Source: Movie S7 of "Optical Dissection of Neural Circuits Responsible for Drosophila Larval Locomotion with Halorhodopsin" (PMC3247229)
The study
The authors express the light-driven chloride pump halorhodopsin (eNpHR-YFP), which silences neurons under yellow light, in Drosophila larvae. They use it to study the circuits behind peristalsis, the wave of muscle contraction that normally runs from posterior to anterior segments.

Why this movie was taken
It belongs to the experiments with light confined to a small part of the nerve cord. A third-instar larva fed all-trans retinal (needed for eNpHR to work) is dissected, pinned flat and performs fictive locomotion. C380-Gal4 drives eNpHR in motor neurons and also sensory neurons. A 543 nm confocal laser (10x objective) is applied briefly to the nerve cord region whose motor neurons innervate body segment A2. A CCD camera films at 30 frames/s; the movie is shown at half speed. Single panel; no clock or scale bar is visible in the frames supplied. The paper does not explain the red colour or state the orientation of this view.

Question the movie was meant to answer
How do the body-wall muscles of A2 and of neighbouring segments behave before, during and after the laser is applied to A2 motor neurons?

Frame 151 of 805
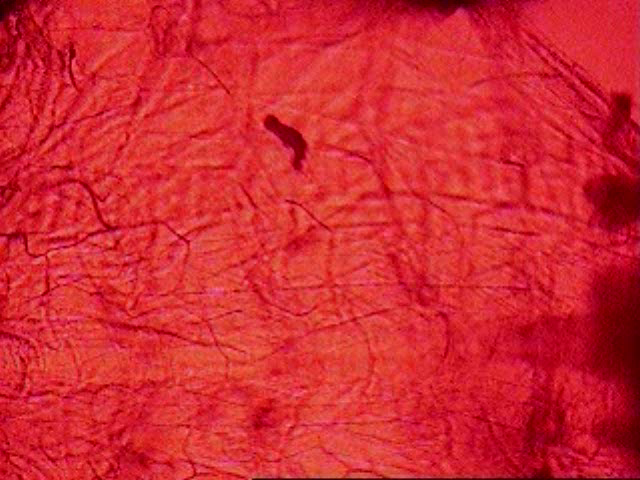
This is the opened body wall of a third-instar larva: a sheet of segmentally repeated muscle fibres on cuticle, supplied with air by tracheae, the dark branching tubes running over it. Each fibre is one multinucleate cell driven by glutamatergic motor neurons whose cell bodies lie in the nerve cord. In fictive locomotion, central circuits fire these neurons segment by segment, normally from posterior to anterior, so each segment shortens and then relaxes as its neighbour takes over.

C380-Gal4 places eNpHR in motor neurons and also in sensory neurons. Under 543 nm light the pump should carry chloride into them, hyperpolarise them and stop transmitter release, leaving A2 muscles without drive. Confining the light to the A2 region of the cord asks whether A2 alone relaxes, or whether the wave in neighbouring segments also falters.

At this moment the wall is mostly spread flat, with fibre edges and long fine strands lying fairly straight, while toward one end the tissue is thrown into closer folds. Those folds could be a contracted segment or simply slack near a pin; one frame cannot separate them. The opaque tissue at the opposite edge is probably residual organ or pinned wall. Neither A2 nor the laser's state can be identified yet.

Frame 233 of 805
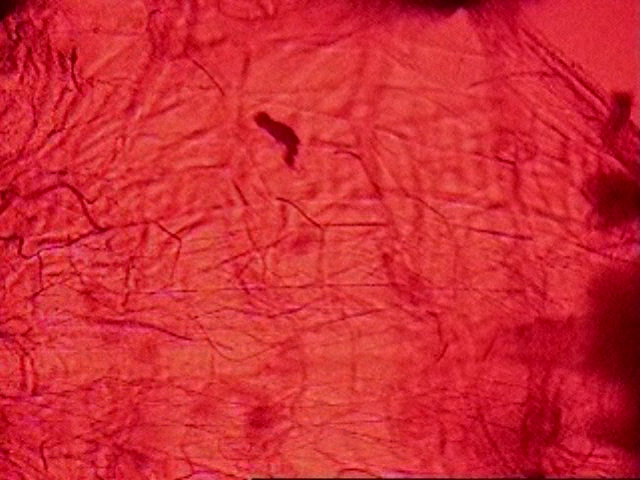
The body wall is now being pulled toward its folded end, probably because muscle there or just beyond the view has begun to shorten. For most of the interval the wall hardly shifts along its length, although some tracheal loops in the middle straighten or kink and fine strands sharpen, suggesting small changes in local tension or wall height. Then, late and quickly, the tracheal branches near the folds and the dark body on the wall slide together toward that end. The opposite edge stays put, so the tissue between is being stretched.

That gradient is what one expects when an active segment drags on passive neighbours: motor neuron glutamate release depolarises its fibres, calcium enters, and they shorten against the pinned sheet. This favours contraction over mere slack for the folded region, but does not prove it. Travel from segment to segment is not yet visible, and neither A2 nor any effect of the laser can be identified.

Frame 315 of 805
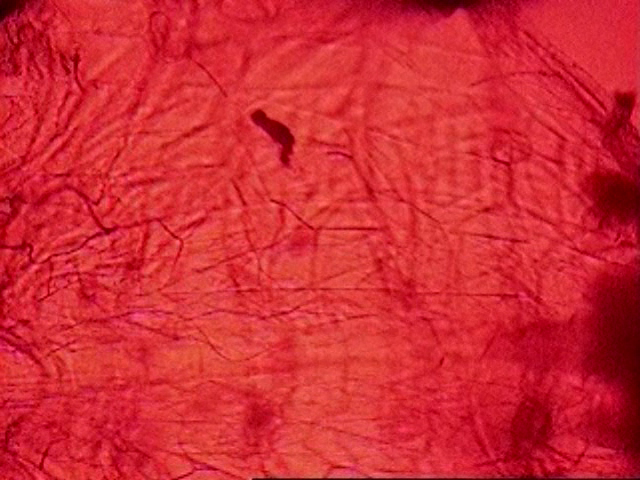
Muscle in the part of the wall near the folded end now seems to be shortening, so the pull no longer has to come from beyond the view. The tracheal junctions beside the folds have moved inward, while the mid-wall tracheae and the dark body have moved the opposite way, toward them. Tracheae are not contractile, and here they ride passively on the muscle, so this convergence and the kinking of fine branches suggest that the fibres beneath are shortening. Tissue on the far side of the middle is drawn along less, and the opposite edge hardly moves, as expected of a less active region being stretched.

The mid-wall stays almost still for most of the interval and shifts mainly at the end. That may be a new burst of motor neuron drive added to held tension, but orderly passage to the next segment is not shown. Nothing here reveals whether A2 neurons are being silenced.

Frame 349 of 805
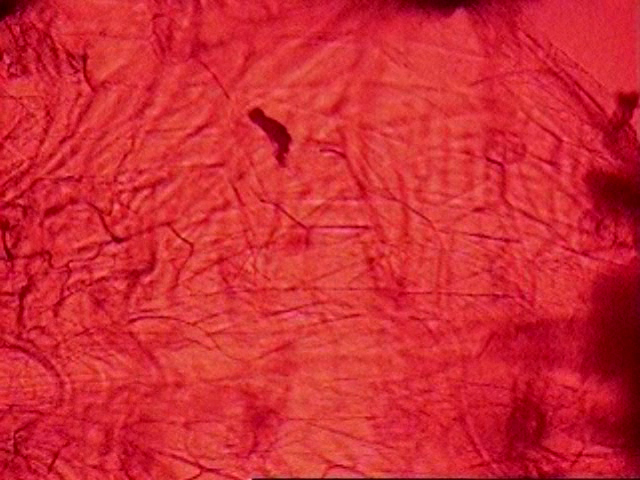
The muscle near the folded end shortens further, and the contraction now seems to involve fibres nearer the middle of the wall. The tracheal junctions there continue inward, their side branches buckle into tighter kinks, and a curved fold appears where the wall had been fairly smooth. The bowed edge beside it also advances toward the middle, while the mid-wall tracheae drift slightly the other way, so the tissue between them is being compressed from both sides.

The shortening speeds up smoothly, with the junctions moving about twice as fast at the end of the interval as near its start. Repeated motor neuron spikes, with glutamate-evoked contractions adding together, could produce this build-up, as could progressive recruitment of additional fibres.

The new fold is the best hint yet of activity spreading toward the middle, but the original folds show no clear relaxation, so a handover between segments remains unproven. Drive clearly persists in this region; whether A2 is silenced cannot be told.

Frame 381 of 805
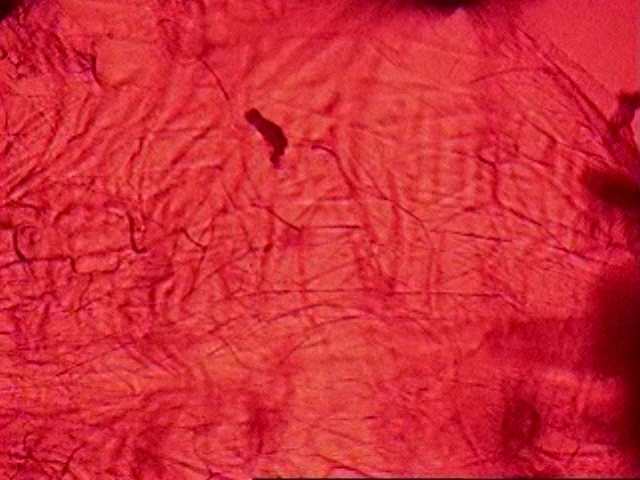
The zone of strongest shortening is now moving from the folded end toward the middle of the wall, the clearest sign so far that motor drive is passing between neighbouring muscle groups. The tracheal junctions beside the folds keep moving inward, while the mid-wall tracheae and dark body drift slightly the other way. The gap between them narrows, and fine branches there bow as they go slack. Angled folds deepen in this zone as the muscle beneath bunches up.

Behind it, the curved fold at the outer end flattens early, and a kinked tracheal loop then opens out somewhat. Those fibres are probably lengthening, either because their motor neurons have stopped firing or because the active neighbour is stretching them. The movement is mostly gradual, as expected of summed synaptic drive.

This strengthens the case for a handover, but segment borders and body orientation remain unclear, so A2 and the effect of the laser still cannot be judged.

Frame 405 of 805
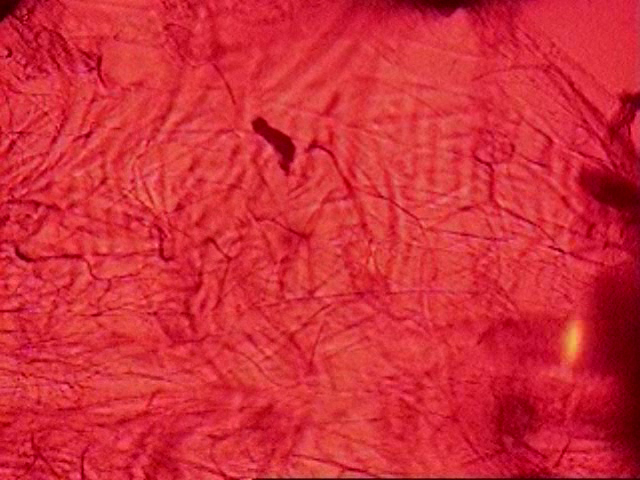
The contraction moves further along the body wall, and the muscle behind it appears to lengthen. The tracheal junctions keep advancing toward the middle, while the kinked trachea behind them straightens and the strands fanning into the junction draw taut. Ahead, fine strands go slack and bend sharply, as expected where fibres are shortening. The dark body, previously drawn toward the folds, now drifts away from them, so the balance of pull has probably shifted past it. This strengthens the case for a handover between segments.

Only at the very end does a small bright spot appear on or beside the opaque tissue, probably the 543 nm laser on the nerve cord. I earlier called that tissue residual organ or wall; it now seems more likely to include the central nervous system. As that lies anteriorly, the wave is probably running forward. The preceding movement is therefore the pre-light baseline. eNpHR can hyperpolarise neurons within milliseconds, but no muscle response can yet be judged.

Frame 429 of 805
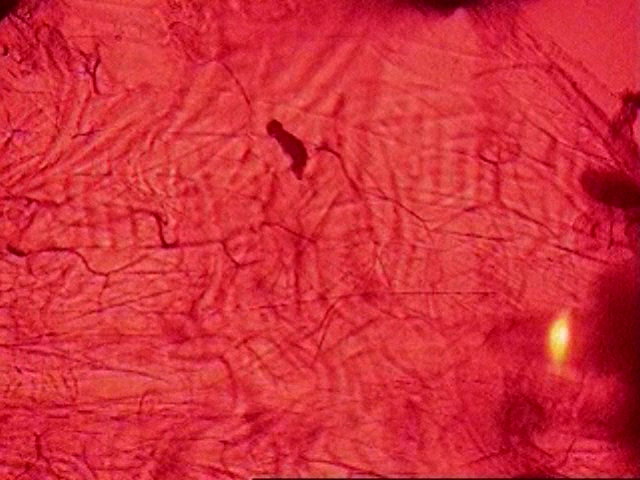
The contraction is now concentrated in the mid-wall, at its strongest so far, while the fibres it leaves behind lengthen. The tracheal junction near the original folds advances a little more, stalls, then edges back, whereas the dark body keeps drifting away from it toward the lit end. Behind the mid-wall a crumpled trachea opens into an almost straight line, so the muscle there has probably lost its drive and is being drawn out by its neighbour. The mid-wall shortens to about 60% of its length at the start of the film and then stops shortening. The wall ahead of it moves a few pixels toward the cord but keeps its length, so it is carried rather than contracting.

The laser spot persists and creeps steadily rearward along the probable nerve cord, against the slight forward drift of the wall. That suggests a scan line being swept slowly over a small stretch of cord, meeting its more anterior neurons first.

Motor neurons driving the mid-wall still fire during illumination, as expected if silencing is confined to the A2 region. The segment ahead, nearest the cord, should contract next and has not. This fits A2 silencing, but the wave may simply not have arrived, so no block can be claimed yet.

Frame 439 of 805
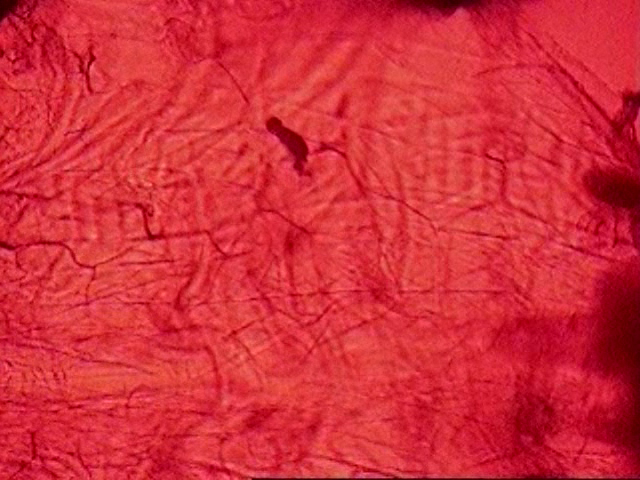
The contracted mid-wall muscle now lets go, without a clear contraction having taken over ahead of it. The mid-wall lengthens by about 15% in 0.2 s, and its two sides move apart: the tracheal junctions and branches on the rear side slide back outward, the tracheae on the cord side edge forward, and the dark body between them hardly moves. The zones on either side keep nearly the same length, so they are mostly carried as the shortened muscle yields. Some folds remain, so the release is incomplete.

The rear side begins to retreat while the laser is still on, and the movement continues across its disappearance. The release is therefore not triggered by light-off. The motor burst to this segment may have run its course, or the scan line, creeping rearward along the cord, may have begun to reach its motor neurons; the second is a guess. Without the spot, a darker tongue of tissue, probably the nerve cord, remains where the light fell.

Halorhodopsin-silenced neurons can fire again within milliseconds of darkness (PMC1808431), so A2 neurons could recover now. No abrupt rebound contraction appears near the cord. If A2 lies in the zone ahead of the mid-wall, it has so far failed to shorten when its turn came, but its position is not marked.

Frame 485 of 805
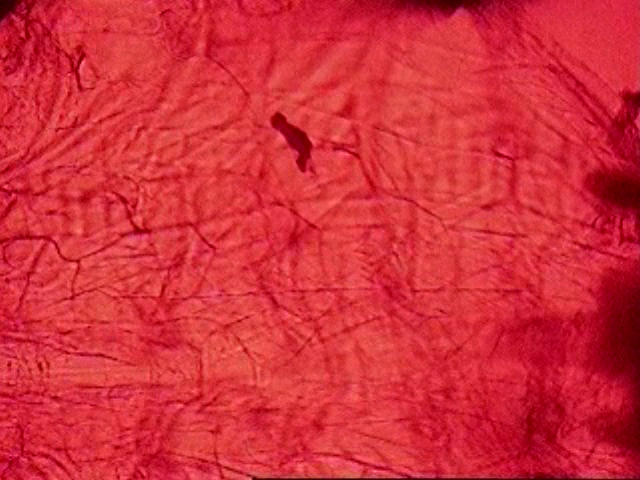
The mid-wall muscle briefly contracts a second time and then relaxes, so the wave tries again at the same place instead of moving on. The release bottoms out in the dark, and shortening restarts just before the 543 nm light returns. For about 0.3 s, reaching into the first half of the new scan, the rear junctions are pulled forward again, the tracheae nearer the cord drift slightly back, and mid-wall folds sharpen. The mid-wall then lets go more fully: while the laser is still on, the rear junctions turn outward and the cord-side tracheae move forward, and this continues through light-off into the next dark gap. By the end the mid-wall has relengthened to about 80% of its starting length.

The light repeats the same rearward creep over the cord before vanishing, so each lit period is one slow confocal scan, lasting about half a second with a gap of about 0.2 s.

The segment ahead still does not shorten. A contraction that renews in one segment but does not cross into the next is what a block at A2 would produce, with the segment behind it held active. The two releases both begin partway through a scan, which could mean that the later lines touch this segment's own motor neurons, but two cycles are too few to prove it. Relaxation does not wait for light-off, so it is not a response to the light ending.

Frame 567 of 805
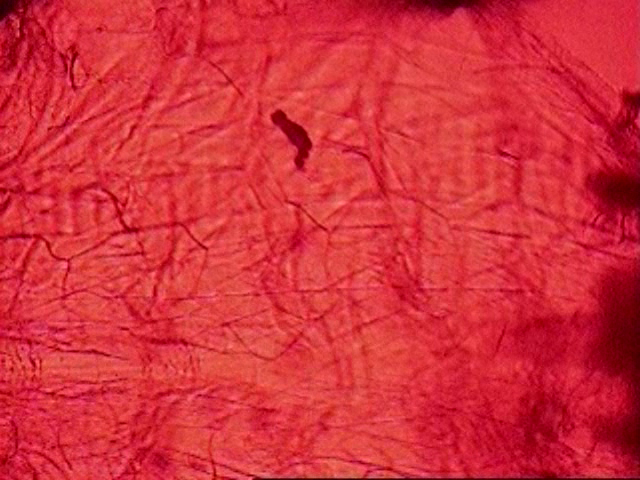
The mid-wall finishes relengthening and the body wall becomes nearly quiet, so motor drive to the stalled segment has largely ceased without passing on. Rearward tracheal junctions slide outward mainly at the start and then creep, while branches beyond the dark body edge toward the cord. The dark body itself barely moves, so the mid-wall between is being drawn out and its folds open into longer, straighter lines. It settles at about 90% of its starting length, and slight residual tension may be holding it there.

The 543 nm light returns twice: a full scan of the cord, then a short one cut off after about 0.2 s. Neither scan sets off a contraction, and no third shortening of the mid-wall follows as it did after the first scan. Through all of this the muscle nearest the cord neither shortens nor rebounds; the zone next to the cord only eases back from the slight stretch imposed earlier.

A wave that stops at one segment border for as long as the cord is being scanned fits silencing of A2 motor neurons. A natural failure of the wave could look similar. At the very end, in the dark, the mid-wall makes a slight creep toward the cord, too small yet to call a new contraction.

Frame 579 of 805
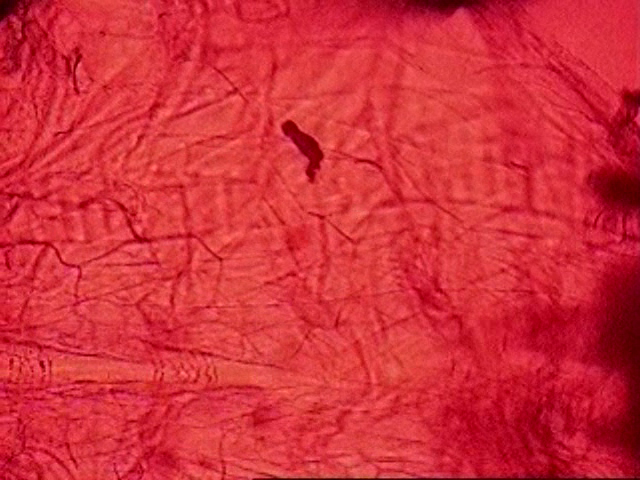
Muscle just ahead of the mid-wall is now shortening, so the contraction picks up about where it had stalled. The visible wall is drawn toward the cord end with increasing speed. The mid-wall tracheae travel farthest, the dark body and rearward junctions less, and the edge by the cord stays almost fixed. The wall is therefore compressed ahead of the mid-wall, as expected if fibres there receive fresh motor neuron drive, and stretched behind it, where fibres are passive. The pull is oblique, so fibres of several orientations may be active.

The rear segments, which shortened first when the wave came through before, are only carried and stretched this time. This is therefore not a whole new wave arriving from the posterior. It is either the halted wave resuming or a contraction started locally at this level.

No laser spot is visible, and the strong movement begins about half a second after the last light ended. Release of A2 motor neurons from eNpHR silencing would let the next segment fire, although so long a delay after light-off suggests the circuit had to rebuild its drive. A2 is not marked, but the muscle now shortening is the best candidate.

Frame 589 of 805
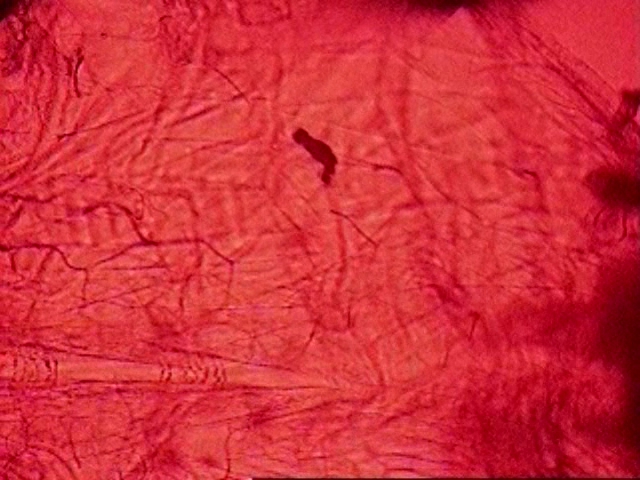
Muscle between the mid-wall and the nerve cord keeps shortening, and motor drive there shows no sign of fading. The mid-wall tracheae slide steadily toward the cord, about twice as far as the rearward junctions and the dark body, while tissue beside the cord hardly moves. The wall ahead is therefore compressed, and a fine branch there bends into a sharp hook. Behind, long strands draw taut as relaxed or weakly active fibres are stretched.

The two patches of short transverse rows along the pale strip are probably denticle belts, cuticle landmarks that repeat once per segment. They shift forward together with almost unchanged spacing, so that segment is mostly being carried passively. Judged by their spacing, the shortening zone spans roughly one segment, as expected of a peristaltic wave.

No laser spot appears, so the motor neurons driving this zone are active in the dark. That fits recovery from eNpHR silencing. A new wave from the posterior would have shortened the rear segments first, and they are stretched instead, but a contraction begun locally cannot be excluded and A2 is still unidentified.

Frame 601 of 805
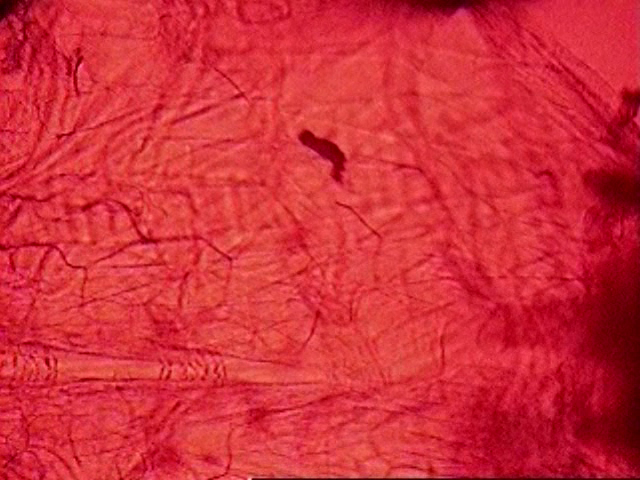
The muscle nearest the nerve cord is now shortening most, so the active zone has moved another step forward. The tracheae ahead of the dark body are drawn toward the cord about twice as far as the dark body itself, and a fine branch beside the cord fades from view as wall tissue crowds against the opaque edge, perhaps buckling out of focus. In the mid-wall the movement comes early and then slows, as expected when the drive that pulled it has passed on.

The rearward tracheal junctions and denticle belts, which were being carried forward before, now stay put. The wall between them and the dark body is therefore still lengthening, probably as relaxed muscle yields to the pull.

No laser spot is visible, so motor neurons serving muscle near the cord can fire in the dark. This supports a forward wave that is not permanently blocked, consistent with reversible eNpHR silencing. Since the rear did not contract first, resumption from the stalled segment is more likely than a fresh wave along the whole body, although A2 is unidentified.

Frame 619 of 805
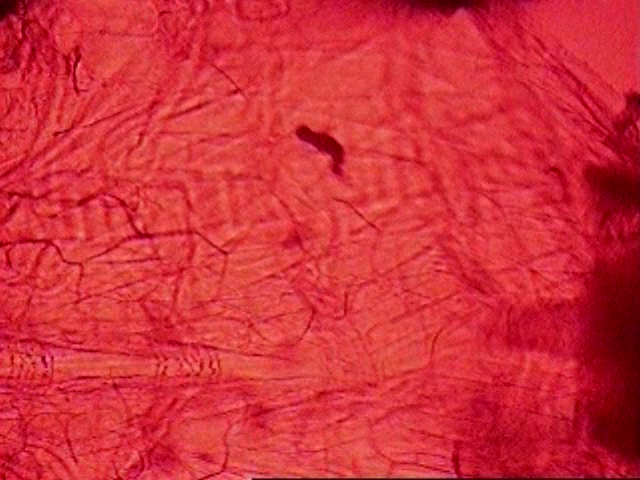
The contraction reaches the very edge of the nerve cord while the muscle just behind it begins to lengthen. Wall tissue beside the opaque mass keeps sliding toward and partly beneath it, more slowly toward the end, and the fibres there come to little more than 60% of their starting length, about as short as the mid-wall became when the wave stalled. A fine branch farther back meanwhile moves away from the cord early and steadily, and the dark body and denticle belts hold still at first and then retreat, mostly at the end. The zone between that branch and the advancing tissue is therefore being drawn out, as expected of a segment whose motor drive has ended while its anterior neighbour is still pulling.

Pale transverse folds beside the cord move forward, sharpen and then soften, which fits tightening fibres there, though a change in tissue height could also contribute. The dark tongue becomes more sharply outlined but barely moves, probably because nearby tissue has shifted out of its way or changed height.

No laser spot is visible, so this release follows from the wave moving on rather than from eNpHR silencing. It shows why relaxation alone cannot be taken as evidence of block. What differed under light was that no neighbour took over.

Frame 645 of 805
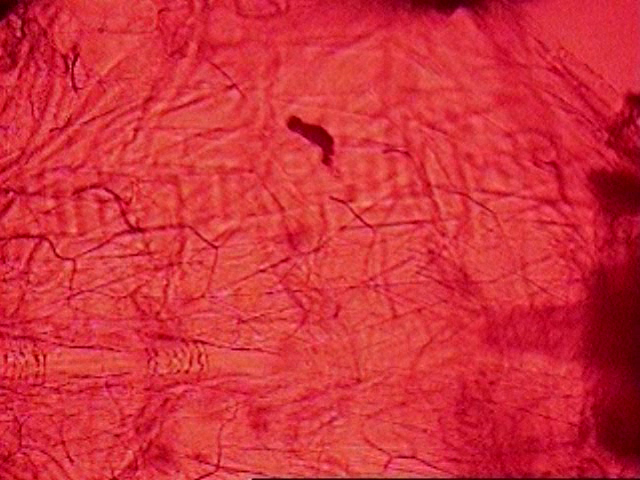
The muscle near the nerve cord keeps relaxing, and the wall it had pulled forward now recoils as nearly one sheet. The tracheal junctions, dark body and denticle belt nearer the middle all slide gradually away from the cord by similar amounts, while tissue beside the cord barely moves. The recently shortened zone is therefore being drawn out. Tracheal branches there, lost or blurred at the peak, become sharp again, probably because bunched fibres thin and the wall flattens back into focus.

At the rear the displacement is smaller and the two denticle belts come slightly closer together. The stretched rear segments are thus regaining length they had lost to the pull, most simply by elastic recoil. A new contraction starting beyond the view could add a similar rearward pull, but no fresh folds yet support that.

No laser spot is visible. This looks like the end of a forward wave running in the dark, and it tells nothing new about silencing of A2.

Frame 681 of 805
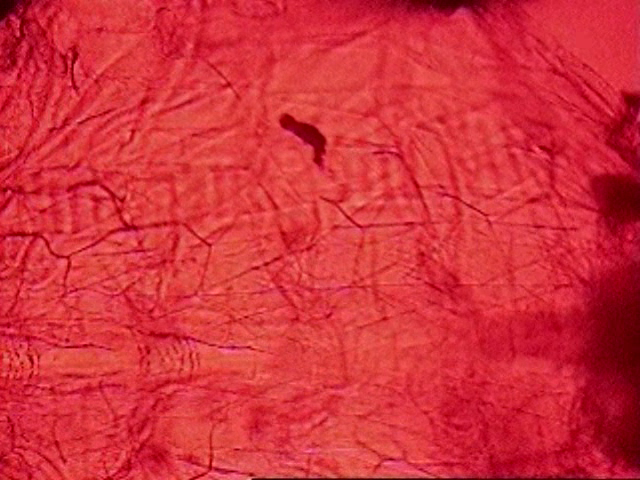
The muscle near the nerve cord goes on lengthening, and the body wall slides further away from the cord, slowly and in small steps. The mid-wall tracheae move most, the dark body and denticle belts slightly less and the rear junctions least, while tissue beside the cord stays almost fixed. Stretch is therefore concentrated in the zone that shortened last. Its tracheae run straighter and stay sharp, as expected if its motor neurons are no longer driving it.

The rear junctions keep almost the same spacing, so that segment is mainly being carried rather than shortening. Elastic recoil of the stretched rear remains the simplest explanation, but continued movement after the initial release makes a new posterior contraction beyond the view somewhat more plausible. Regular transverse ridges near the cord become clearer, then soften, probably slack fibres or cuticle being drawn flat.

No distinct laser spot appears, so this slow relengthening cannot be credited to eNpHR. If it is the lull between waves, it resets the wall for the next one; A2 remains unidentified.

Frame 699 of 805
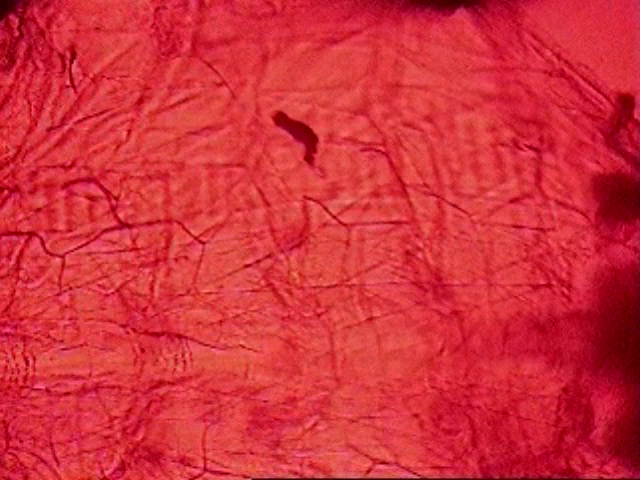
Relengthening has now reached the muscle right beside the nerve cord, while the mid-wall, which had been drawn out before, begins to shorten. Tissue next to the cord, held almost in place until now, lets go quite abruptly, and the wall moves rearward about three to four times faster than before. Tracheae near the cord travel farthest, mid-wall branches less, and the dark body, rear junctions and denticle belts least. Wall edges beside the cord also pull away from the opaque tissue, uncovering paler tissue.

The fibres closest to the cord, and perhaps those hidden beneath it, are therefore yielding, probably because their motor drive has fallen. The rear junctions keep their spacing, so the rear is still mainly carried. Because the mid-wall shortens at the same moment as the tissue ahead of it is released, elastic recoil after stretch is the simplest explanation, with a long oblique fold there becoming sharper as it draws in. An early new contraction is possible but not needed.

No laser spot appears, so eNpHR is not expected to be driving this release. Without knowing which muscle belongs to A2, it shows neither block nor recovery.

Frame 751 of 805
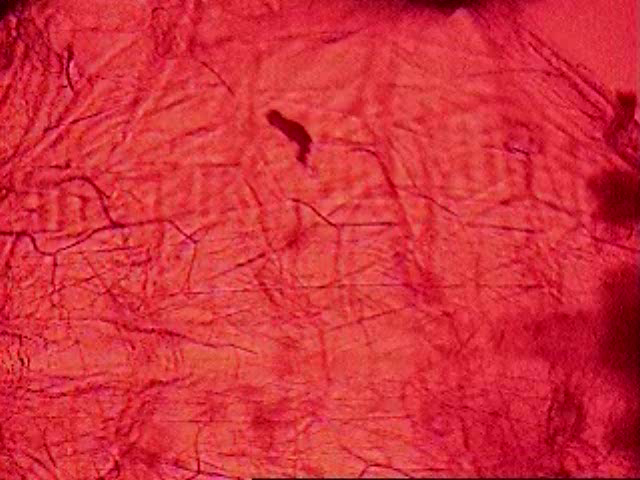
Muscle beside the nerve cord keeps lengthening, and the rear wall now moves rearward as well, so a new posterior contraction is becoming more plausible than recoil alone. Tracheae near the cord still travel farthest, but the rear junctions, which lagged before, now shift almost as much as the mid-wall and slightly more than the dark body. Most of this happens early, then slows to a creep.

Near the cord, tracheal strands emerge beside the opaque tissue as the wall is drawn out, consistent with low motor drive there. At the rear, creases deepen and the inner denticle belt fades, probably because the cuticle beneath buckles or changes height as muscle shortens. The rear junctions come only slightly closer together, however, so active shortening there is not proven.

No laser spot appears. If a new wave is starting, its rear motor neurons are firing in the dark, but it has not yet travelled forward and cannot show whether A2 recovered from eNpHR silencing.

